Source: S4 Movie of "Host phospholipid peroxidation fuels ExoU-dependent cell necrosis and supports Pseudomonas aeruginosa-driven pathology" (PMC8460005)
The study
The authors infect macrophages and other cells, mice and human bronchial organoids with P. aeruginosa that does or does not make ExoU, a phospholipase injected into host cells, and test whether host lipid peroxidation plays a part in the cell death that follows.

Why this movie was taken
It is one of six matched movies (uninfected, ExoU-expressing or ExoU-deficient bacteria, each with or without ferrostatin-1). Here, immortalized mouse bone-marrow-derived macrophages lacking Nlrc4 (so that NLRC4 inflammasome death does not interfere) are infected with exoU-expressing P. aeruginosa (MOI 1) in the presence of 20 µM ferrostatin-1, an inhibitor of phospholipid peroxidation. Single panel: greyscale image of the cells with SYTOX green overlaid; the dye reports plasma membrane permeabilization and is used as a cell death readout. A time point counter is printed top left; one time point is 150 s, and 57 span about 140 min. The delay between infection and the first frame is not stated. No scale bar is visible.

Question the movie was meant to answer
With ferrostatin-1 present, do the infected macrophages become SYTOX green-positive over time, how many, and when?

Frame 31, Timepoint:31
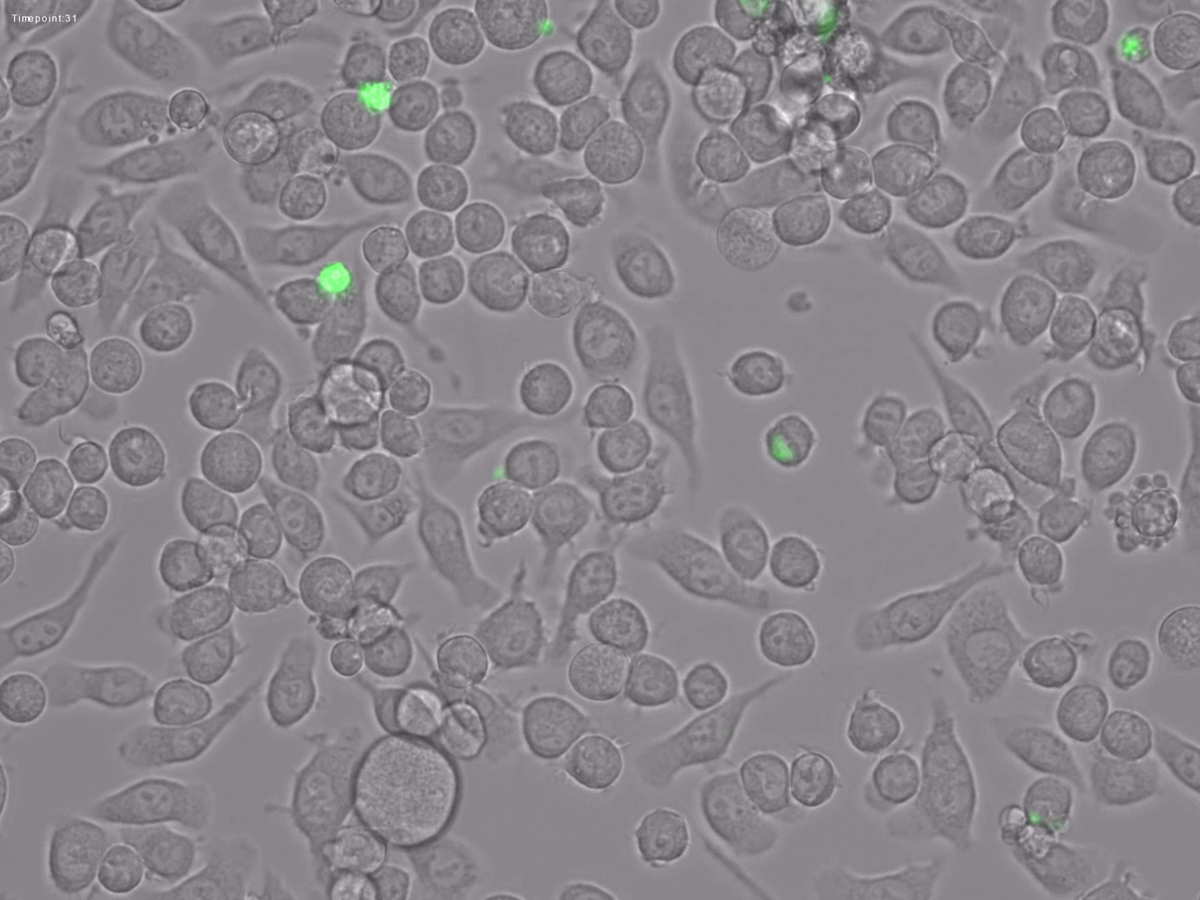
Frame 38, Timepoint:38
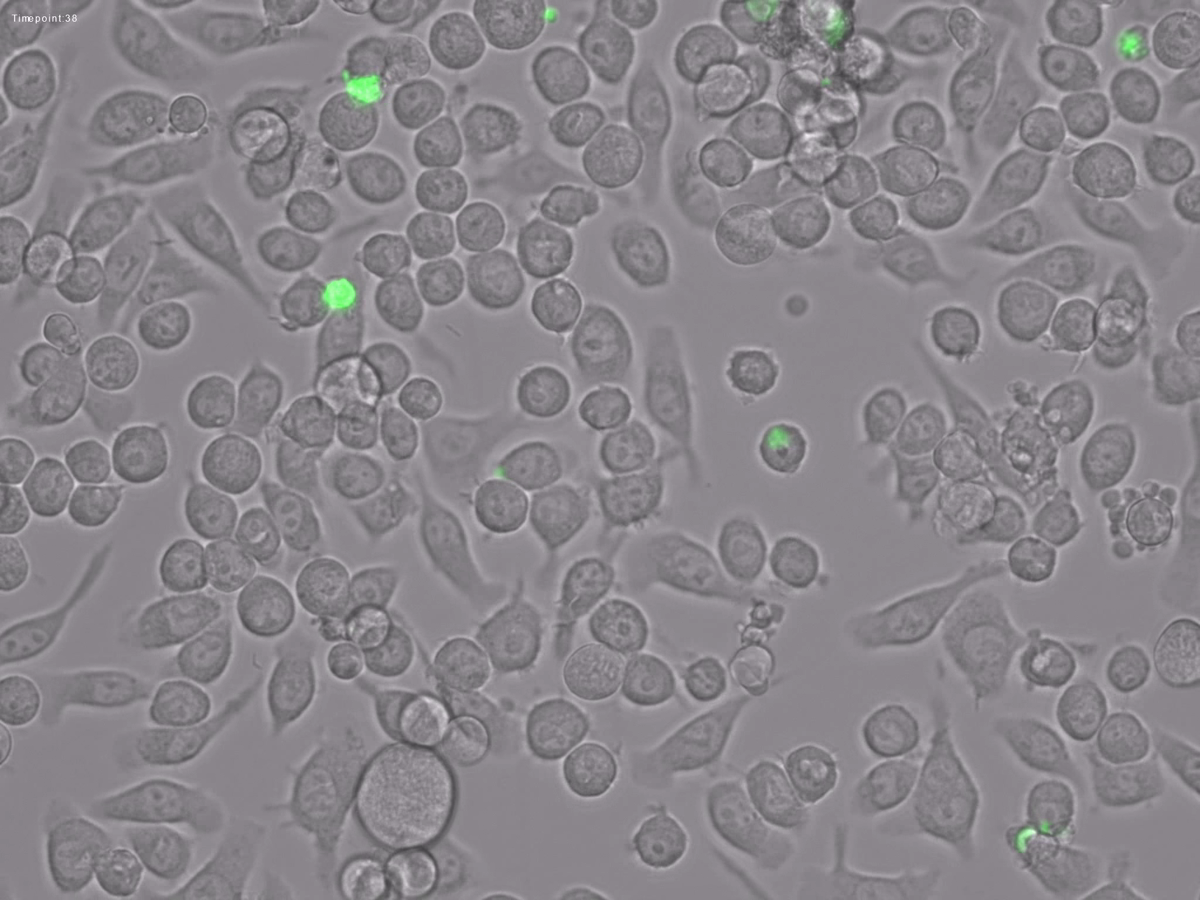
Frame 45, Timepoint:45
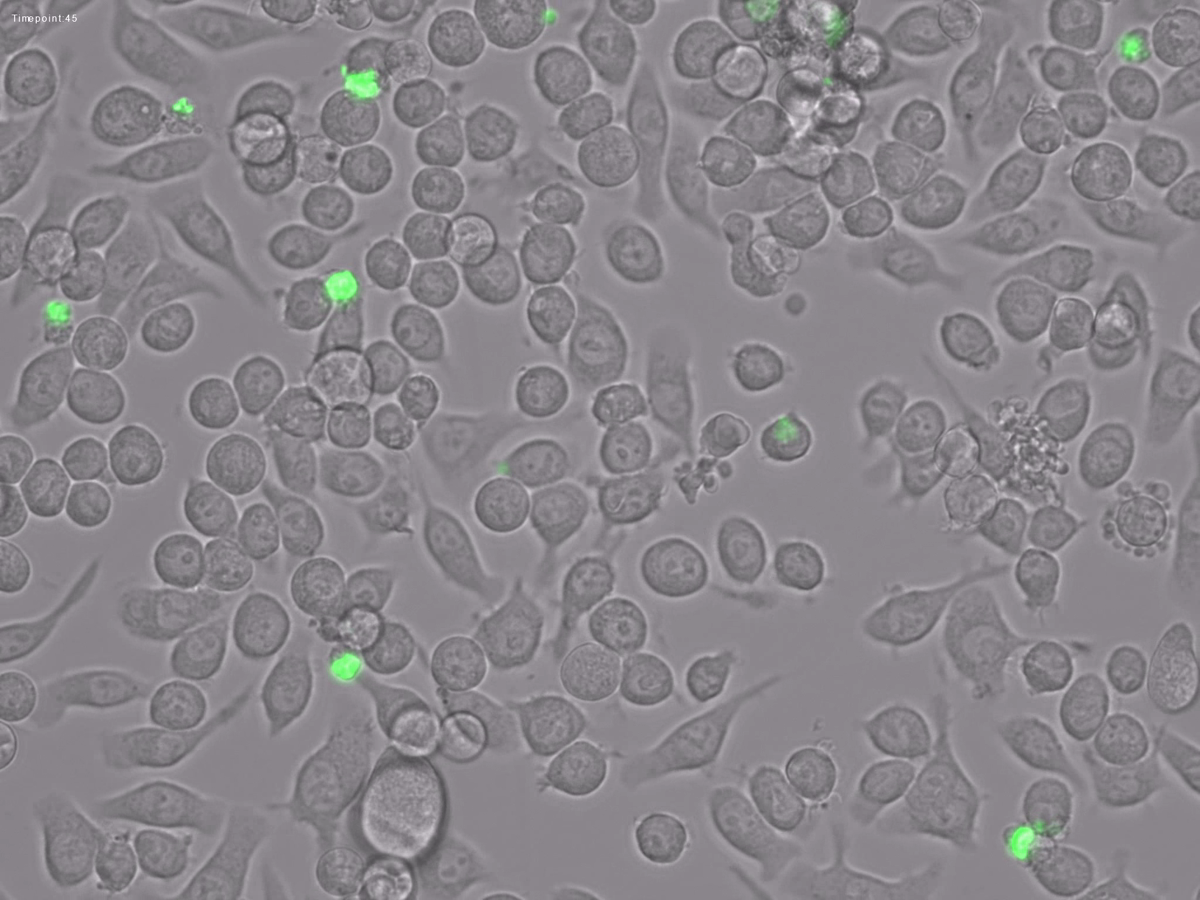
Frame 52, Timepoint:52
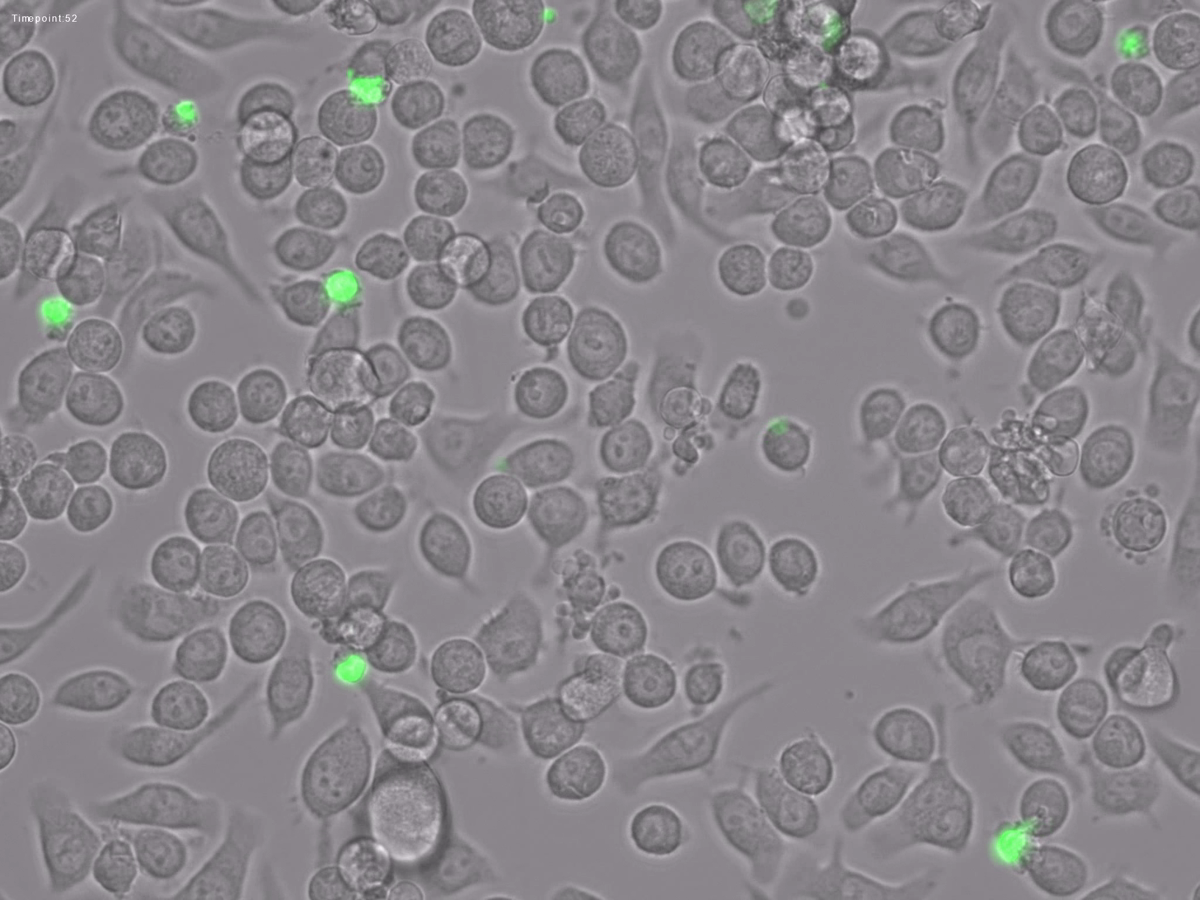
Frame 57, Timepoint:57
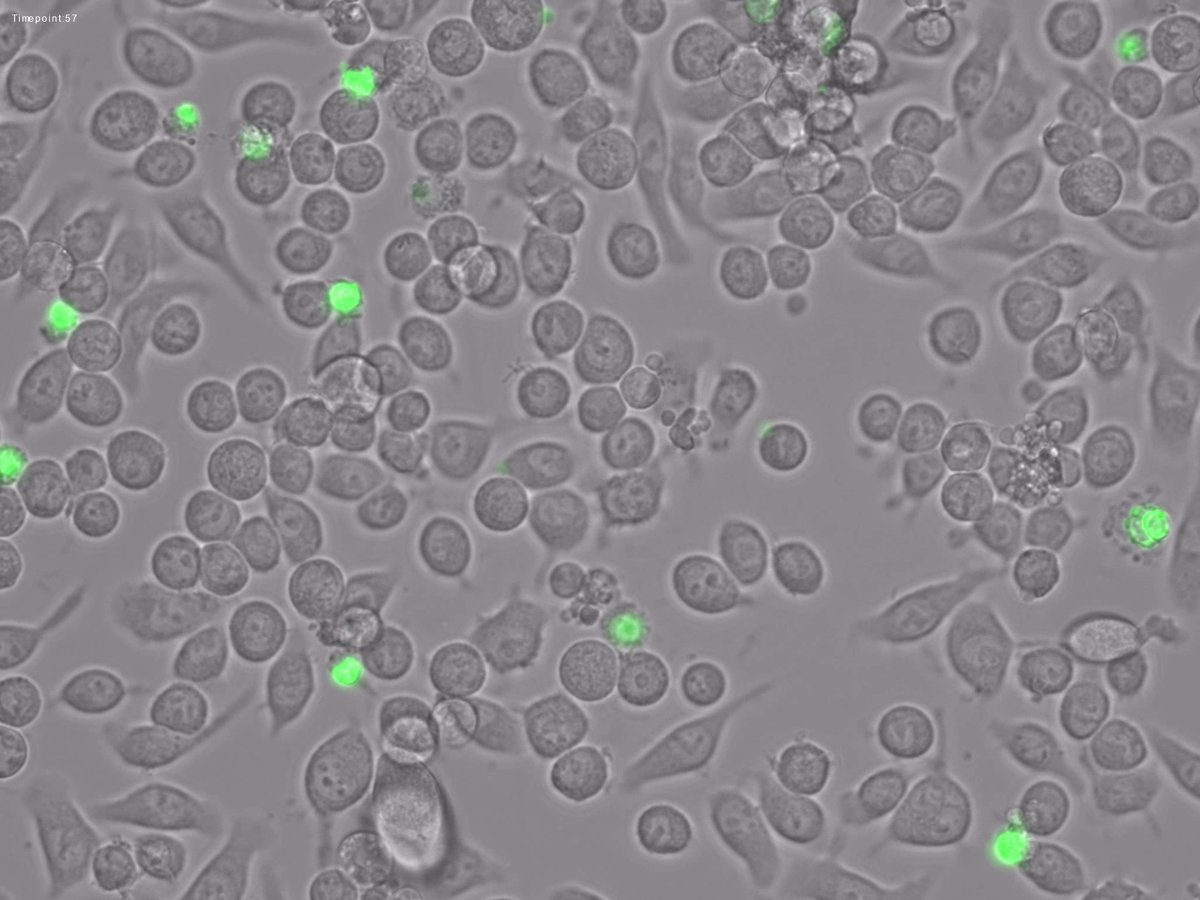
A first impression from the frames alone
The type of death seems to change late: full-sized cells now leak quickly. Seen in frames: most earlier dye entries involve small bodies or remnants. From time point 53 dye enters full-sized cells: a granular cell at the left edge, a smooth round cell whose nucleus first stains as a ring (55), and a large raised cell that stains in patches (57). A ring over a nucleus of normal size fits an unfragmented nucleus in a cell that has just become permeable, while compact or patchy signal fits condensed remains. Inference: the late rise may be the start of a distinct, toxin-driven primary lysis that ferrostatin-1 postpones or only partly blocks, and not more background turnover. The rosette leaking at 56 belongs to the slow class and should be counted apart.

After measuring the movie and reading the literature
Late bursting of whole cells despite ferrostatin
In the last six frames four whole, unfragmented macrophages burst and took up dye, probably the delayed toxin killing that the paper already plots for ferrostatin-treated cells, although the movie cannot prove this because whole cells also burst when the bacteria lacked the toxin.

Macrophages can take up SYTOX green in two ways: a shrunken or fragmented corpse finally leaks, or an intact cell bursts. The first reader proposed that this ferrostatin-treated, ExoU-infected field changes from the first to the second near its end. The cause cannot be tested in these movies, and the control that bears on it came out against specificity, so that comes first: exoU-deficient bacteria with ferrostatin (S6) give 5 whole-cell lyses, against 4 here. This meets part of the reader's own refutation test.

The observation itself holds. The 5 earlier dye entries counted are in small bodies or remnants. From frame 52 four cells that match their neighbours by eye lyse: a left-edge cell (granular 52, dye 53), a smooth cell with a nuclear ring at 55, and two cells at 57. Only one of the four shows a clear ring. Circle fitting did not confirm full size for two of them. The rosette leaking at 56 had broken up at 20. Brightness and frame-difference checks are clean.

Delayed ExoU lysis remains the best reading (about 60%, for three cells). In untreated ExoU infection (S3) about 24 of 30 reviewed deaths are whole-cell, from frame 15, some with the same ring, and in 20 measured cells the final collapse came 0-1 frame before dye. S1, S2 and S5 gave 0 of 3, 0 of 7 and 0 of 7. Tempo is only a loose guide: 4 of 5 S6 cells took about 2-5 frames, but the left-edge cell here overlaps them, at least 2 of the 20 S3 cells changed several frames earlier, and a slow granular S3 cell was not measured. The raised cell resembles deaths in uninfected cultures.

The paper already carries the main idea. Fig 2 is titled for the delay; Fig 2E follows ExoU infection with ferrostatin to 240 min with a late rise, while catalytically dead ExoU stays flat. The text offers drug instability or peroxidation-independent killing, and re-dosing, added after review, lowers death further. These are close to the reader's proposed experiments. The inward-filling nuclear ring was described for ExoU-infected HeLa cells in 2014.

What remains unreported in the passages read is the single-cell form of four deaths here and five in S6, each one field. A figure-level search was limited to Fig 2 and S2; the Word rebuttal was not opened. Verdict: observation confirmed, interpretation partly supported, essentially in the source paper, low interest.

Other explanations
1. ExoU-independent infection-driven lysis, as in S6: about 25%. For: 5 S6 whole-cell events (dye from 34, 40, 41, 51, 57) with overlapping tempo. Against: 0 of 7 in S5 (same bacteria, no drug); exoU-deficient bulk LDH only a few per cent with or without Fe1 (Fig 2A, S2A); S142A + Fe1 PI flat (Fig 2E). Untested: inflammasome or other host pathway.
2. Background turnover or secondary necrosis: about 12% for A, B, D; about 40% for C. For: raised and small-body deaths in S1, S2, S5. Against: A, B and D were neighbour-sized by eye with no prior fragmentation.
3. Imaging artefact: under 3%; brightness and frame-difference checks clean.
4. Chance clustering of 4 events in 6 frames with none recognised in the previous 51: cannot be excluded as the window was chosen afterwards; Fig 2E independently supports a late rise but not a change of death type.

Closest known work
Nearest: PMC8460005 (source; targeted passages, Fig 2, S2 and response read): delayed ExoU death under ferrostatin-1 in bulk, with catalytically dead ExoU, phospholipase inhibitor and re-dosing. Left as new: only the single-cell description of 4 S4 deaths and the 5 S6 deaths.
PMC4111512 (Sato and Frank 2014; opened, targeted passages): time-lapse of ExoU-infected epithelial cells; SYTOX green 'stained from the edge of the nucleus ... progressing towards the center' after rounding and blebbing. Same: rim-first ring filling inward. Differs: HeLa cells, no ferrostatin, tens of minutes.
PMC8241856 (opened, passages): time-lapse PI of ExoU necrosis in A549; no death-type switch.
PMC8929383 (opened, abstract passages): ExoU and mitochondria in macrophages; not this point.
PMC7614980, PMC8720079 (search listings only, not opened): NLRP3 pyroptosis with another bacterium, and regulated secondary necrosis; leads, not tests.

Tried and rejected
- Ring stain and full size as proof of ExoU: rejected; S6 has both features without ExoU.
- Tempo as a clean classifier: rejected; S4 cell B overlaps S6, and at least 2 of 20 measured S3 cells changed several frames before dye.
- Dye rise time: S4 late events are cut off by the end of the movie.
- Circle-fit diameter: gave 34-36 px for A and B and 58 px for the small frame-7 body, against what is seen; usable only for isolated round bodies.
- First collapse-lag script returned nothing.
- Tracker missed cell D and split or double-counted some S3 objects; S3 counts are approximate. Classification was by one unblinded viewer.
- An S6 raised refractile cell (152,614; dye from about 42) was left out of the five as not clearly full-sized.

